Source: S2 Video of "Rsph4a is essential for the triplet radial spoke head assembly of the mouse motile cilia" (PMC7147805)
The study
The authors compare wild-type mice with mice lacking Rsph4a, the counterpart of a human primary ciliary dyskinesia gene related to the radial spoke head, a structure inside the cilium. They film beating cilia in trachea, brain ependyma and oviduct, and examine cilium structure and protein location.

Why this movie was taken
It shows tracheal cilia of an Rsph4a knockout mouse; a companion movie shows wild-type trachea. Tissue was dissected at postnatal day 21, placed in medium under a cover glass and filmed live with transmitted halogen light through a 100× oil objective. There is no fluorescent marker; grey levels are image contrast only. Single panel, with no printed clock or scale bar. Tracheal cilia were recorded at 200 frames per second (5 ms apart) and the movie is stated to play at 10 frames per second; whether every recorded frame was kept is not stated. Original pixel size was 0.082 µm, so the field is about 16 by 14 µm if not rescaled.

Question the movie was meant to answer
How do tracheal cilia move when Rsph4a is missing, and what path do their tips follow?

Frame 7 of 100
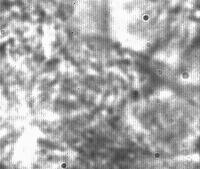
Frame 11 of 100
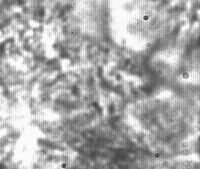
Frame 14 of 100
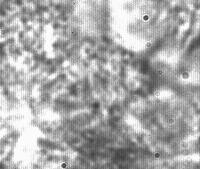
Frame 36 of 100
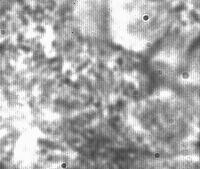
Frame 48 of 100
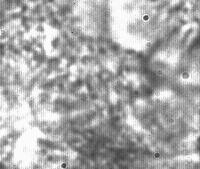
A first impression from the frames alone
The rotating beat seems to keep a slow and a fast part. Seen: in the kymograph a dark profile lingers for several frames low on the line before most passes (about frames 6-10, 29-32, 40-43, 52-55 and 64-66). It then reaches the upper part within one or two frames, and a pale diagonal descends afterwards. A uniform rotation seen face-on would spend equal time at each phase. Inference: the knockout cilia may retain some effective/recovery timing asymmetry although their path is elliptical, so loss of Rsph4a may remove planarity without erasing the uneven stroke. A tilted circular path, or different shafts crossing the line, could also give this pattern.

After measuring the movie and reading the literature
Slow-fast trace does not prove uneven ciliary rotation
Along one line through beating mutant airway cilia a dark band rises slowly and then streaks upward in some beats, but evenly rotating cilia draw such patterns too, and a direct speed measurement on this one tuft cannot tell even rotation from a moderately uneven one.

The deciding test, angular speed of single tips, could not be run: no feature survives a full loop. What follows concerns one knockout tuft.

Normal airway cilia swing quickly one way and return slowly. The first reader asked whether cilia lacking Rsph4a, which circle, keep a slow and a fast part, because a dark profile on one line lingers low, leaps up and is followed by a descending diagonal.

The rhythm is real: 11.65 frames, about 17 Hz if all frames were kept, explaining four times more variance than surrogate periods. A slow rise completed before the streak occurs in 4 of 8 beats. Fixed low and high bands have similar dark runs, and nearby lines differ.

The leap is misread. During the streak the tuft's contrast moves right and down; upward motion is slower and earlier. Steep shafts appear to sweep sideways across the line (inferred). The low-then-high pattern is no commoner in the knockout tuft (27-28 of 250 positions) than in uniform-rotation simulations (29-61), and 3:1 simulations look the same. So the line pattern cannot diagnose uneven speed. Single-shaft simulations support this only weakly: 1 of 12 panels drew a clear hook, with tip motion unlike the real contrast.

Direct flow is inconclusive. Speed modulation is 0.055 in the knockout tuft; 20 uniform simulations span 0.011-0.100 and 3:1 simulations 0.056-0.184. Against my reading, the knockout main-axis ratio, 1.11-1.21, exceeds four uniform simulations (1.01-1.03) and its core reaches the 3:1 range; the lower-right tuft keeps one fast direction. For it, the left half and neighbouring regions disagree. True ratios of 2-5 are not excluded.

Wild-type trachea scores 0.30-0.36 in three tufts of one movie, wild-type oviduct 0.139; knockout oviduct and ependyma score 0.035 and 0.007. A fully wild-type stroke is therefore unlikely here, but no rotating simulation reached 0.30, so planar and rotating beats are not strictly comparable on this measure.

Fig 1B draws the loop without time marks, and I found no stroke timing in the passages read. Rotation after spoke-head loss is well known. The nearest result is fast and slow strokes on a curved path in normal Tetrahymena.

Verdict: the line pattern is real in part; inferring an uneven stroke from it is a line-sampling artefact. Whether a moderate uneven stroke remains is untested at the single-cilium level.

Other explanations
1) Residual uneven stroke in the KO (about 30%). For: the ratio and stable direction above. Against: h1 within null; left half inconsistent over time (109, 65, 208 degrees) and three neighbouring regions fastest at 242, 43 and 248. Power is weak: the lowest 3:1 simulation (0.056) and 5:1 simulation (0.065) barely exceed KO 0.055, and the sub-region values fit every simulated ratio up to 5:1.
2) Fully wild-type asymmetry retained (under 5%). KO 0.03-0.09 versus 0.30-0.36. Caveat: no rotating simulation, even 9:1, reached 0.30, so this compares rotation with planar beating and is not like for like.
3) Tilted circle: in straight projection uniform speed on a tilted circle gives opposite equal velocities half a cycle apart, so tilt alone makes no one-way stroke (established geometry), though it shapes the line trace.
4) Different shafts crossing the line: several dark features share rows 80-105 within a cycle; likely contributes, not separated.
5) File artefact: frame differences steady (8.0-9.6), 1.1% saturated. Not the cause.

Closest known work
Nearest: PMC12517402 (opened), normal Tetrahymena tips on a semicircular path with fast and slow strokes, tracked in 3D by bead in 36 angular sections. Same idea; different organism, spokes intact. It cites the Rsph4a rotation and proposes such analysis in spoke mutants. Left as new: any speed-by-phase measurement in a spoke-head mutant, which this movie does not settle.
PMC7147805 (opened): same movie; rotation only.
PMC4049301, PMC11011699, PMC9257073 (opened): circular or rotational beat in RSPH1/RSPH4A patients; no speed by phase in passages read.
PMC8490363, PMC12541429, PMC12979858 (opened): rotatory beat after central-pair or spoke-protein loss; no angular-speed analysis in passages read.
PMC6197291 (abstract only): asymmetric strokes of isolated tracheal cilia.
Shinohara et al. 2015 was not found in the searches and not read.

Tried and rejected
Wild-type folding failed: no shared short period, so fold-free local flow was used. Integer block matching was too coarse. Folded global flow (KO peak ratio 1.42, bootstrap 1.35-1.69; uniform 1.21-1.59) separated 1:1 from 3:1 poorly. The h1 measure also saturates: 9:1 simulations score no higher than 3:1. Full-loop feature tracking was not possible.
Changed after checking: interpretation moved from 'not supported' to 'cannot tell', the bound on hidden asymmetry widened, and the drift-then-streak claim counted as 4 of 8.

